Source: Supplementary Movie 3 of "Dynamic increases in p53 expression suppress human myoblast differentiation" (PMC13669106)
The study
The authors follow immortalized human skeletal muscle myoblasts (clonal line M007, carrying a p53-Venus fluorescent reporter) by time-lapse microscopy after a switch to low-growth-factor differentiation medium, and ask how p53 levels over time relate to what individual cells do.

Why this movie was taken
It is the example brightfield movie for cells given differentiation medium (2% horse serum) plus 15 µM Nutlin-3, a small molecule that blocks MDM2, a negative regulator of p53. Other movies show medium without the drug, and the Venus channel. Single panel, greyscale brightfield, no fluorescent marker shown; 20x objective, 37 °C, 5% CO2. Medium and drug were added at the start of imaging. The printed clock runs from 0h 0m to 49h 40m. The legend says frames every 5 min, but the file has about 299 distinct frames, so about 10 min apart. Scale bar 100 µm. The match to Movie 3 rests on file number and brightfield appearance; the frames carry no treatment label.

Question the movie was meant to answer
How do the shape, arrangement and fate of myoblasts change over about 50 h in differentiation medium with Nutlin-3?

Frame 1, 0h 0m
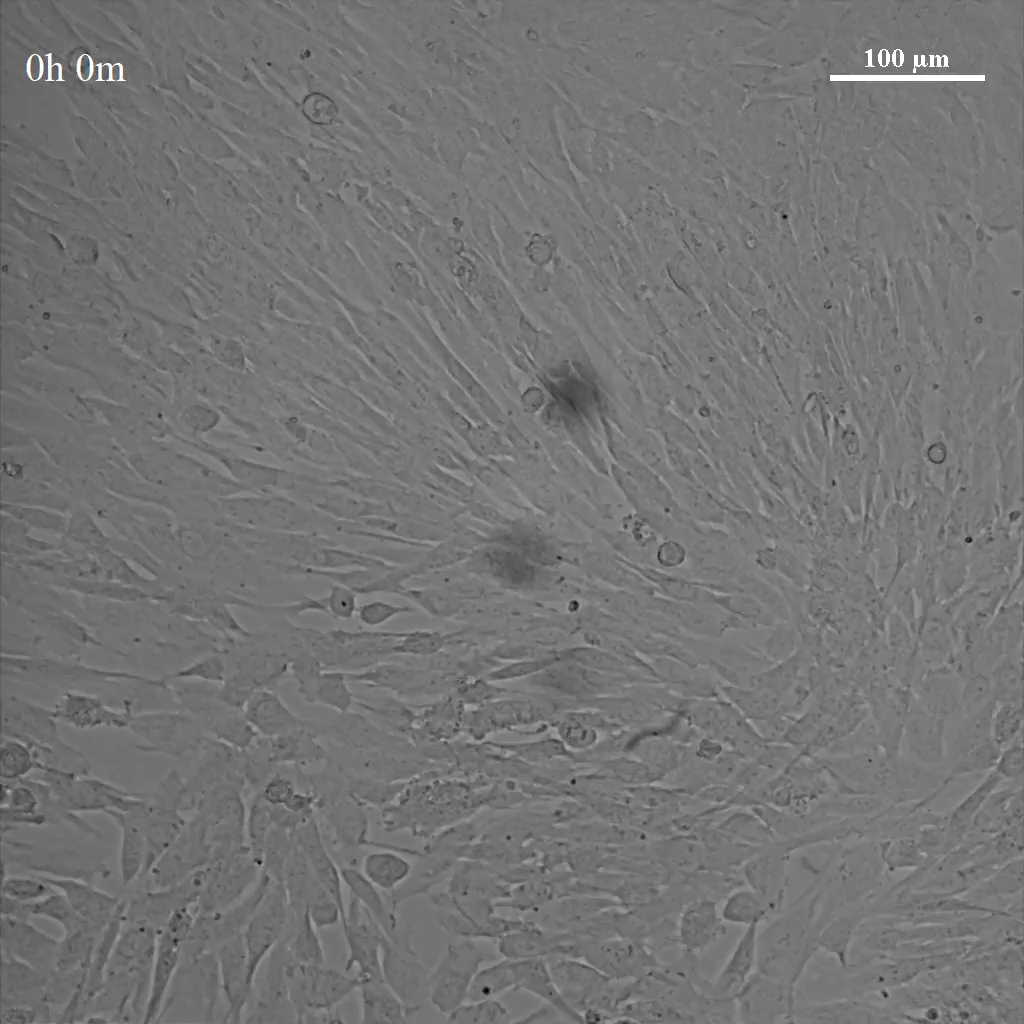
These human myoblasts are still a proliferating, single-nucleus population, because the low-serum medium and Nutlin-3 have only just been added. They have grown to near confluence. Over most of the field, spindle-shaped cells pack side by side in a curving, locally parallel sheet, while the lower left is looser, with broader, polygonal cells and bare gaps. Among them sit rounded cells, some probably in mitosis; one below the centre holds two parallel dark bars, consistent with separating chromosomes in anaphase. A few granular, fragmented bodies suggest some death before the drug could act. I see no clear myotubes.

In other work, growth-factor withdrawal makes myoblasts leave the cell cycle, partly through p21, switch on myogenin, elongate, align and fuse into multinucleated myotubes. The existing alignment probably reflects crowding rather than differentiation.

MDM2 normally binds p53, blocks its activity and tags it for degradation. Nutlin-3 occupies MDM2's p53-binding pocket, so p53 should accumulate without DNA damage. Raised p53 can enforce arrest through p21 or trigger apoptosis through PUMA and BAX, and could favour or impede differentiation. The experiment asks which fate prevails: division stopping, fusion, or cells rounding up and detaching. Brightfield reports these outcomes, not p53 itself.

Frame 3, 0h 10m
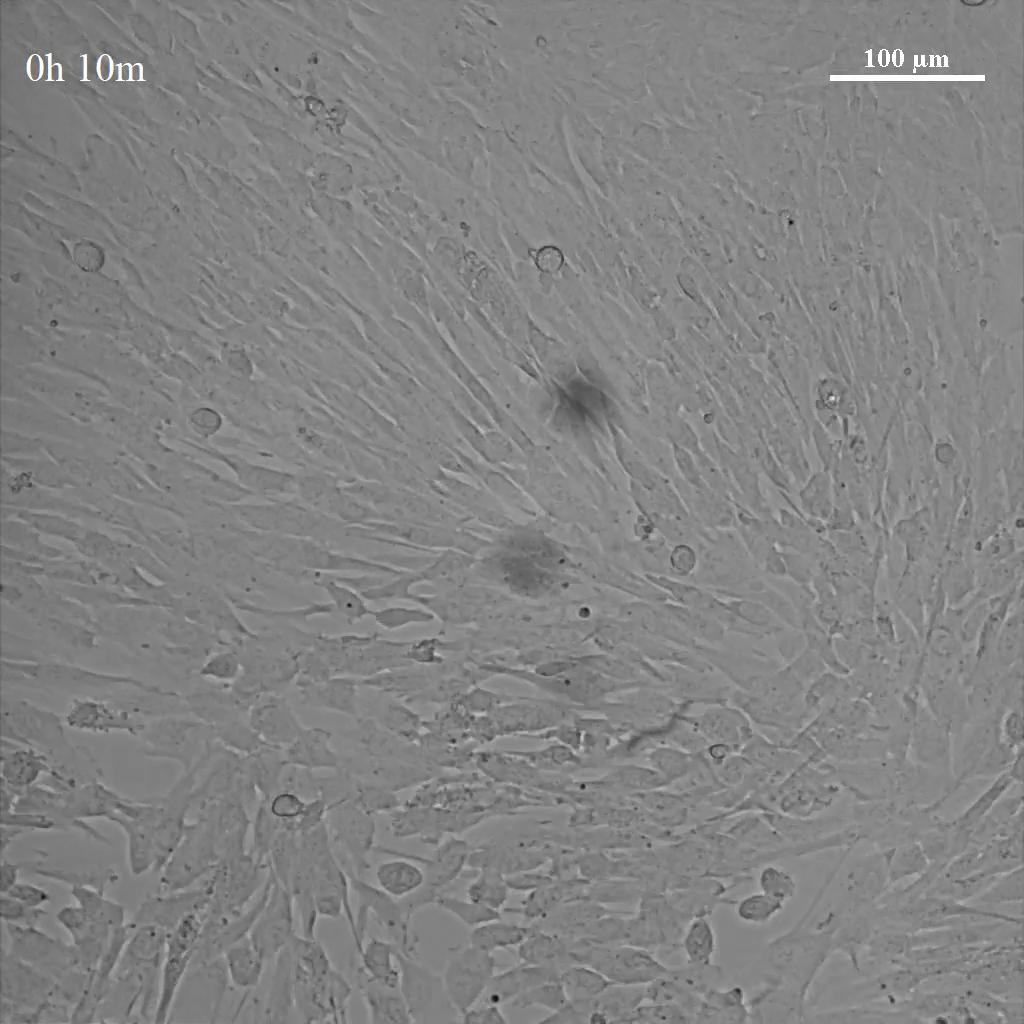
The myoblasts are finishing divisions already under way and adjusting their adhesion; 10 minutes is too short for much p53-driven change. The anaphase-like cell below the centre has lost its round outline, and a bright cleft now runs between two flattening halves. This fits cytokinesis and supports the earlier reading. A blebbing cell above the centre has become a smooth sphere, probably mitotic rounding, though detachment would look similar. Near the top, another round cell pinches and then becomes a lumpy cluster, either blebbing daughters or apoptotic fragments.

In the looser lower region, cells retract. A spindle cell that stretched across the lower-right gap at 0h 5m no longer spans it at 0h 10m. The spread cell above pulls in and probably becomes the compact body now touching their shared neighbour, while a nearby cell narrows and bare space widens. Actomyosin contraction and adhesion release can act within minutes, so ordinary motility or the medium change could explain this. Nutlin-3 may already be stabilising p53, but its transcriptional effects typically take hours. I see no fusion.

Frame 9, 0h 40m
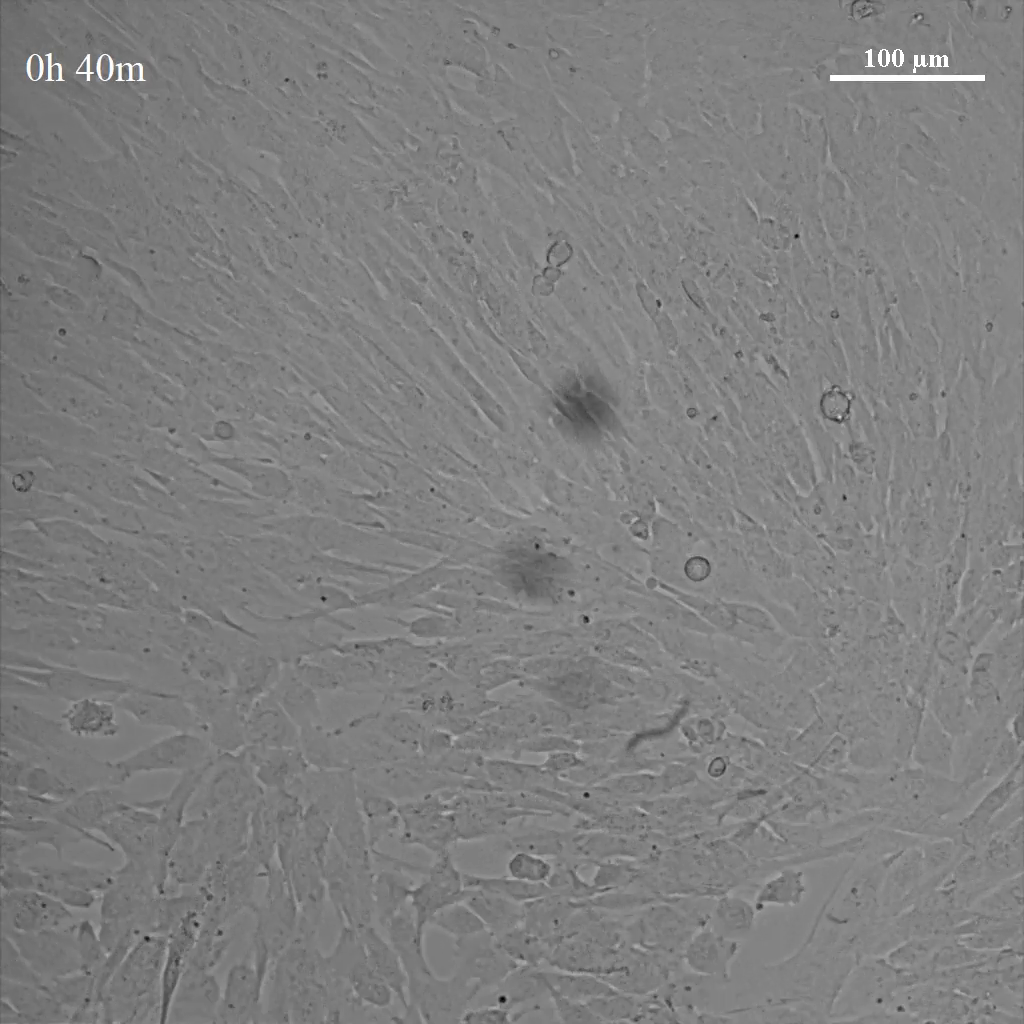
The myoblasts are still completing divisions, so any p53 raised by Nutlin-3 has not yet stopped cells already committed to mitosis. In the looser lower region, a large rounded cell below and left of centre carries a central dark bar at 0h 15m and is two small round daughters at 0h 20m, which move apart and flatten by about 0h 35m. This fits cytokinesis followed by renewed adhesion. Near the top, the lumpy cluster becomes two bodies at 0h 15m that lose their outlines by 0h 25m, so division is likelier there than apoptotic fragmentation. Beside the lower-right gap, one compact cell spreads back into the sheet while its neighbour keeps a ragged edge, so the earlier retraction there was at least partly reversible. Softer focus may exaggerate the flattening.

The sphere above the centre stays smooth until about 0h 25m, then pinches from 0h 30m into unequal lobes. Mitosis and apoptotic blebbing both remain possible until the lobes respread or persist. Another round cell, right of centre, carries surface blebs. If it is dying, death this early more likely reflects prior damage or handling than p53-driven transcription. I see no fusion.

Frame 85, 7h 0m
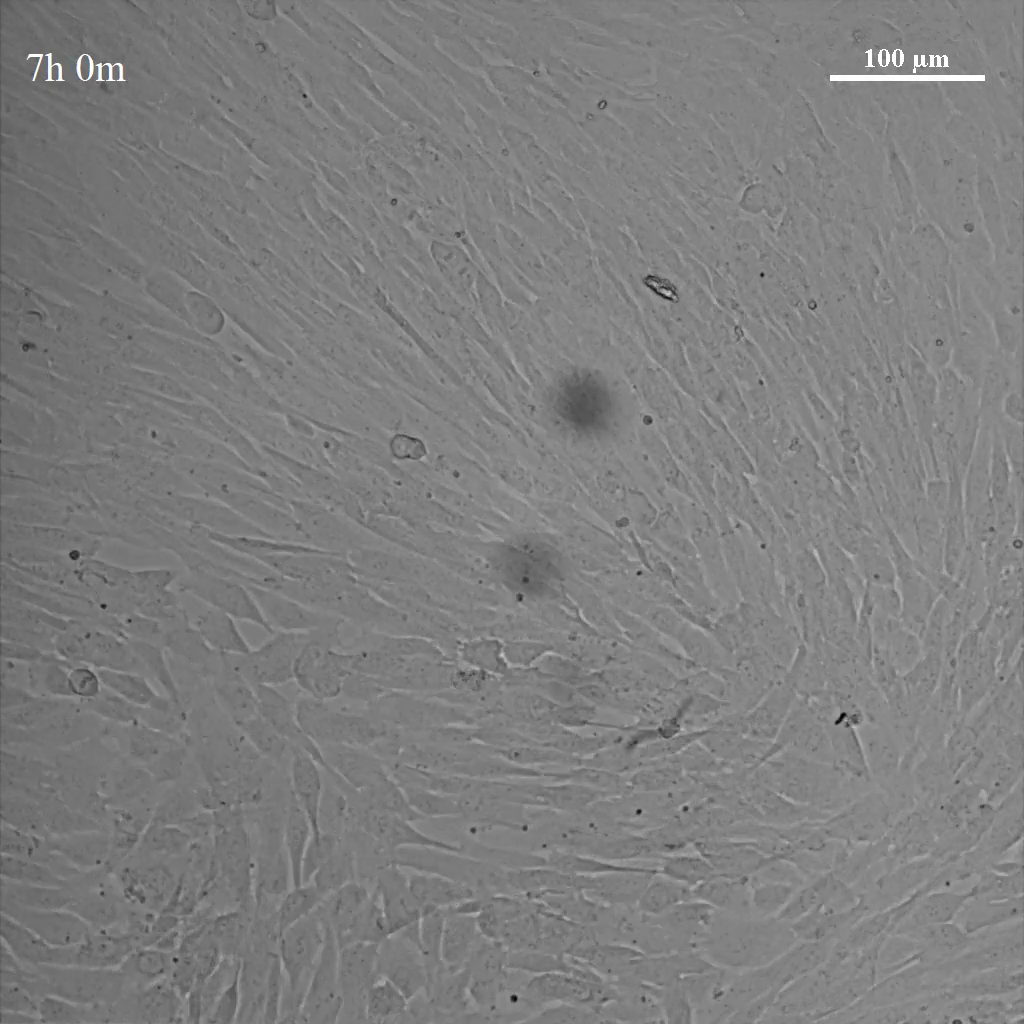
The myoblasts are still entering mitosis hours into treatment, while the sheet closes up. Rounded cells and paired daughters recur in several regions. The budding sphere above the centre leaves no visible remnant by 1h 5m, so it probably divided and respread. A very large rounded cell at the lower right, seen from 5h 55m, pinches into two unequal lobes at 6h 30m and has flattened by 6h 45m, which fits division, perhaps incomplete. At 7h a tight doublet left of centre fits a division, and a round cell at the lower left has a dark chromosome-like plate. Fewer round cells stand out now than at 2h 45m, but this does not prove slowing. In other cells, Nutlin-3 raises p53 and p21 within hours; those already in G2 probably slip through before arrest takes hold.

The large lower-right gap fills and many lower-field cells become spindle-shaped and parallel, probably through spreading, migration and added daughters rather than differentiation. In contrast, one small compact body below and right of centre has neither divided nor respread since 0h 40m, consistent with a dead cell. I see no widespread apoptosis and no clear fusion.

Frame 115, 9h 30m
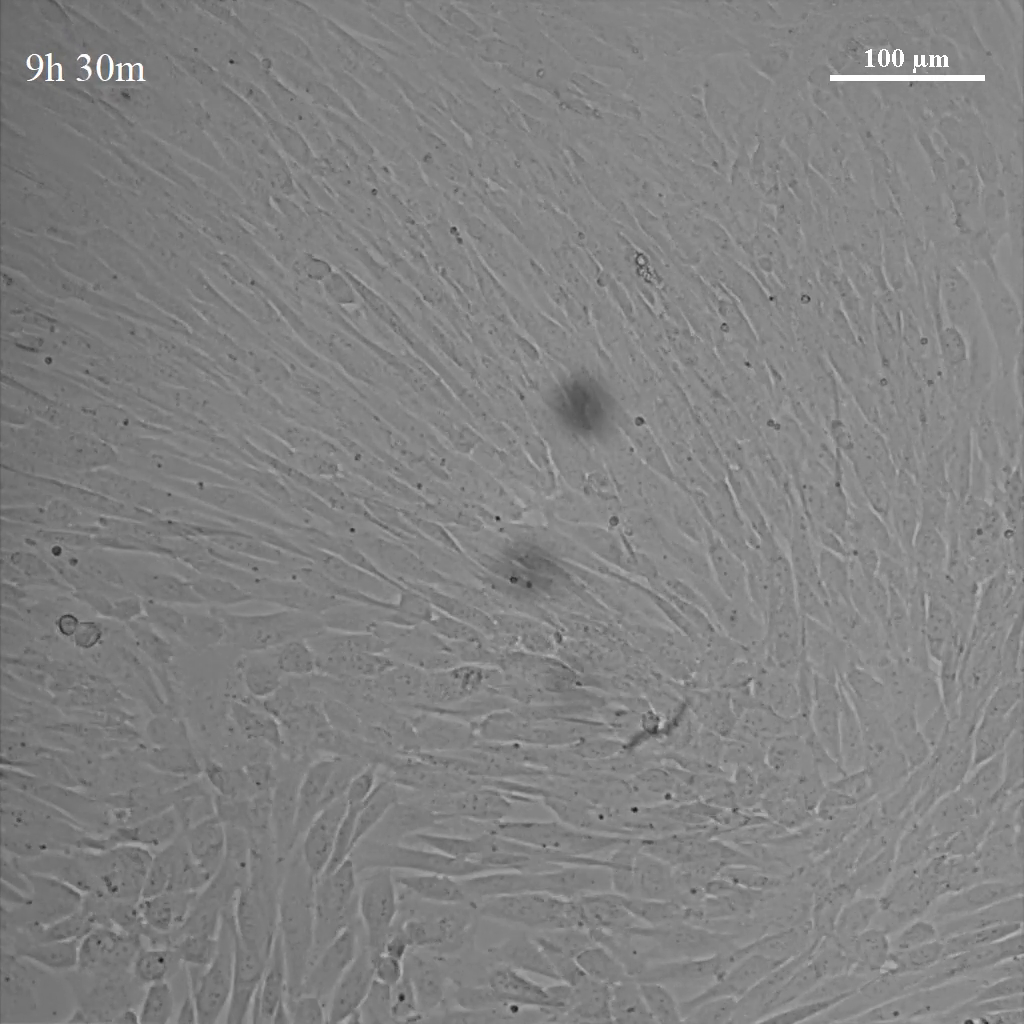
The myoblasts are still completing mitosis 7 to 9.5 hours into Nutlin-3, so any arrest is not yet population-wide. The lower-left cell with a plate at 7h reaches anaphase at 7h 10m and is two daughters by 7h 25m, while its neighbour rounds up with a central dark bar of its own. Below and right of centre, a large round cell at 7h 50m becomes two small neighbours by 8h 15m. In the lower field, another round cell carries a central dark bar at 8h 15m and is two small round cells by 8h 30m. At the left edge, a cell stays round from 8h 15m to 9h, turns lumpy by 9h 10m and is a doublet at 9h 30m. Division is likely, though blebbing death is not excluded. Some cells probably passed G2 before p21 rose high enough, or p53 accumulates unevenly between cells.

Bare gaps on the left narrow as neighbours spread, and lower-field cells form slender bundles meeting other streams at an angle, a crowding pattern that could later aid fusion. The compact body below and right of centre is still there at 9h 30m, too long for mitosis, so it is probably dead material. I see no clear fusion or death wave.

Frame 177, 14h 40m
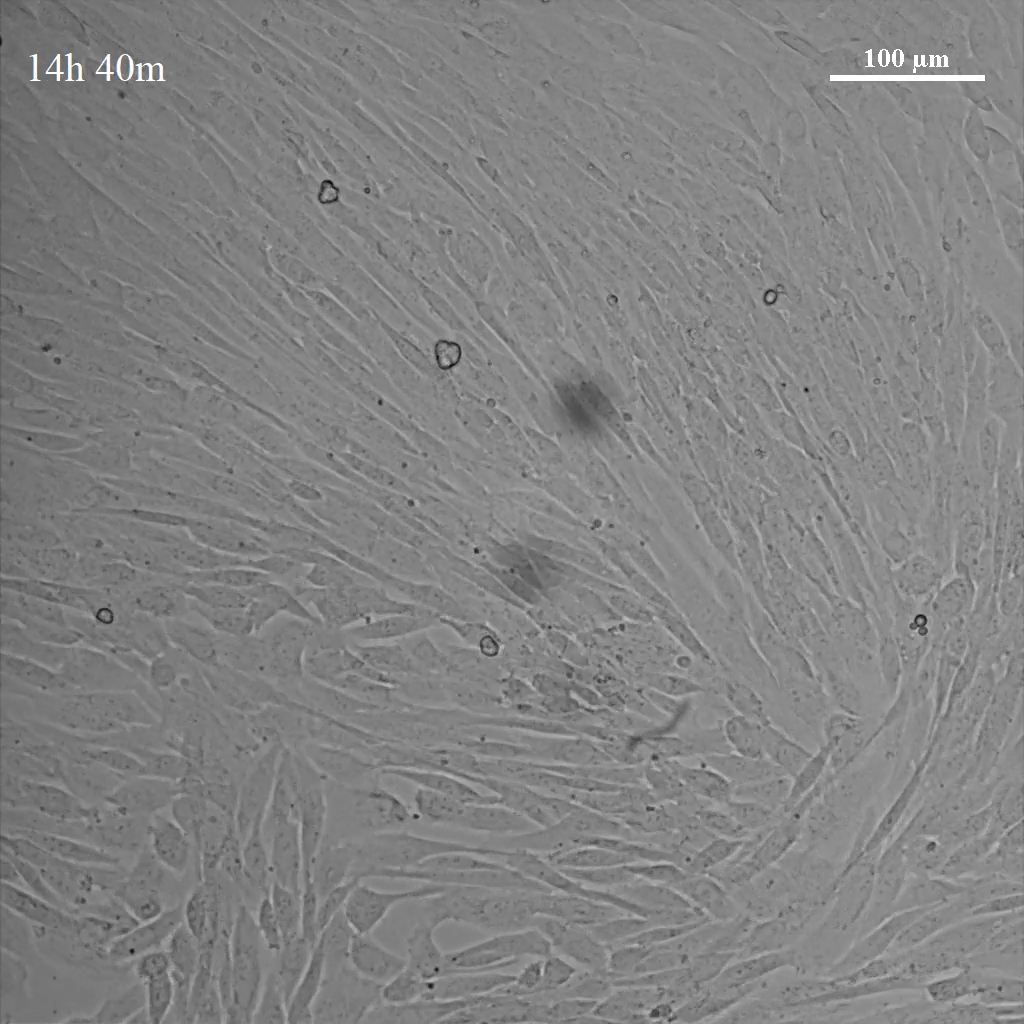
The myoblasts are now losing scattered cells, while a few still divide. The left-edge doublet from 9h 30m has flattened into the sheet by 10h 20m, which supports the division reading. Near the top, a large sphere splits at about 10h 35m and its halves are gone from view within 10 minutes, as expected if daughters respread. Below centre, a large round cell shows two separating bars at about 12h 35m, becomes two neighbours by 12h 45m, and these spread by 13h 50m. Above and left of centre, another sphere pinches into two at 14h and flattens by 14h 30m. So a minority still escapes arrest.

In contrast, a lobed, sharp-edged body that appears nearby by 10h 20m keeps changing outline for over four hours without yielding daughters. Similar bodies appear below centre, at the left, on the right and at the upper left by 13h 50m. Failure to divide or respread favours apoptosis, and the timing would suit p53-driven PUMA and BAX. Growth-factor withdrawal alone also kills some myoblasts, however, and drifting debris could add to the count.

Below centre, granular material collects among narrowed cells. Elsewhere, lower-field cells become slimmer and small gaps open between them, suggesting contraction or elongation. Most cells stay attached and aligned, and I see no clear fusion.

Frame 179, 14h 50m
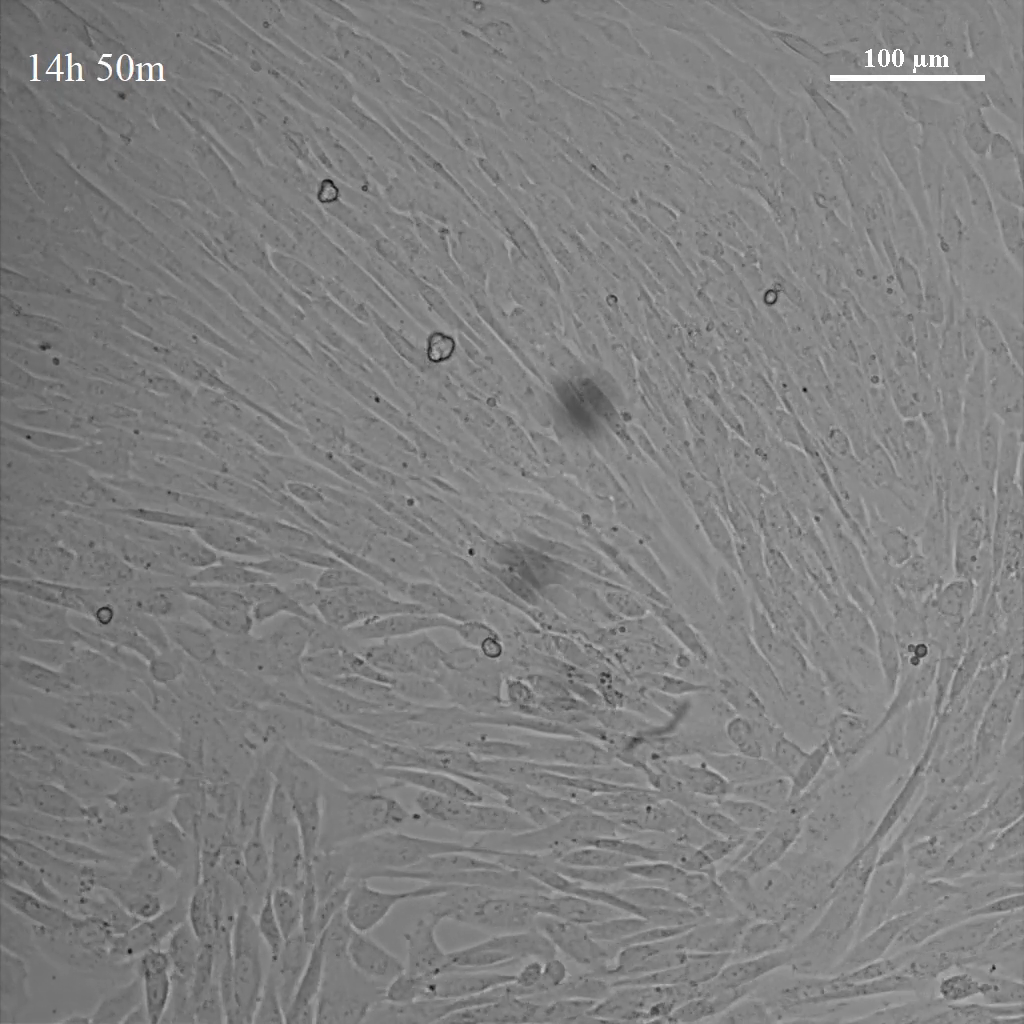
The myoblast sheet is largely steady over these 10 minutes, while dead or dying material shifts on top of it. On the right, a cluster of small spheres stays put until 14h 45m, then jumps nearly 20 µm by 14h 50m as the attached cells around it hold position. It is therefore probably a loose apoptotic remnant, and my earlier count should not treat it as a death at that spot. The lobed body above and left of centre also moves several micrometres and changes outline, again without respreading or yielding daughters, so it is probably weakly attached too.

Below centre, a cell beside the granular patch becomes rounder and more sharply outlined, and near the lower-right edge another turns compact and granular. Both could be early retraction before death, but reversible contraction is equally possible this soon. A slit opens beside a slender right-hand cell, consistent with local contraction. I see no completed division or clear fusion.

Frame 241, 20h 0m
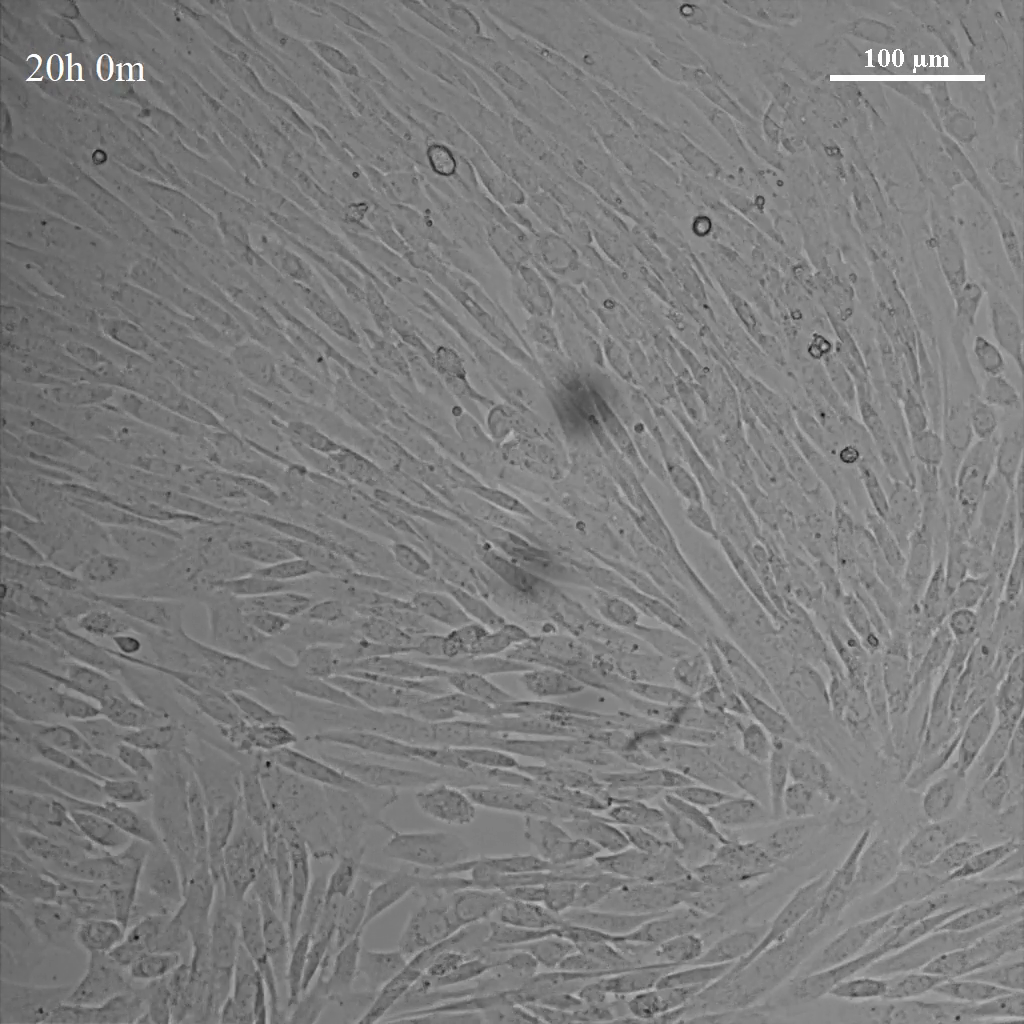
The myoblasts are rearranging into a fan whose long axes converge on a thin, smooth hub in the lower right, where streams meet from above, left and below. Aligned contractile cells often form such foci when streams collide, so crowding and actomyosin tension probably suffice; differentiation-linked elongation may add to it. More cells show distinct, slender bodies with visible nuclei, and a gap opens in the lower field between about 15h 15m and 16h 15m, suggesting narrowing or retraction, though sharper focus exaggerates the outlines.

Death remains scattered. A dark, compact body at the left persists from 17h 25m, while new refractile bodies lie over the upper and right-hand sheet. The upper-left body shrinks into a granular cluster, favouring apoptosis. The lobed body nearer the centre loses its sharp outline, leaving a granular oval of uncertain fate. Granules below centre disperse, perhaps through drift or engulfment.

In the lower field one cell still divides: it is round with a dark central plate at 16h 15m, in anaphase at 16h 30m, and two daughters at 16h 35m that have spread by 17h 5m. So at least one cell can complete mitosis after 16 hours of drug. It is the only division I can find in this interval, which is consistent with most cells having stopped cycling. I see no clear fusion.

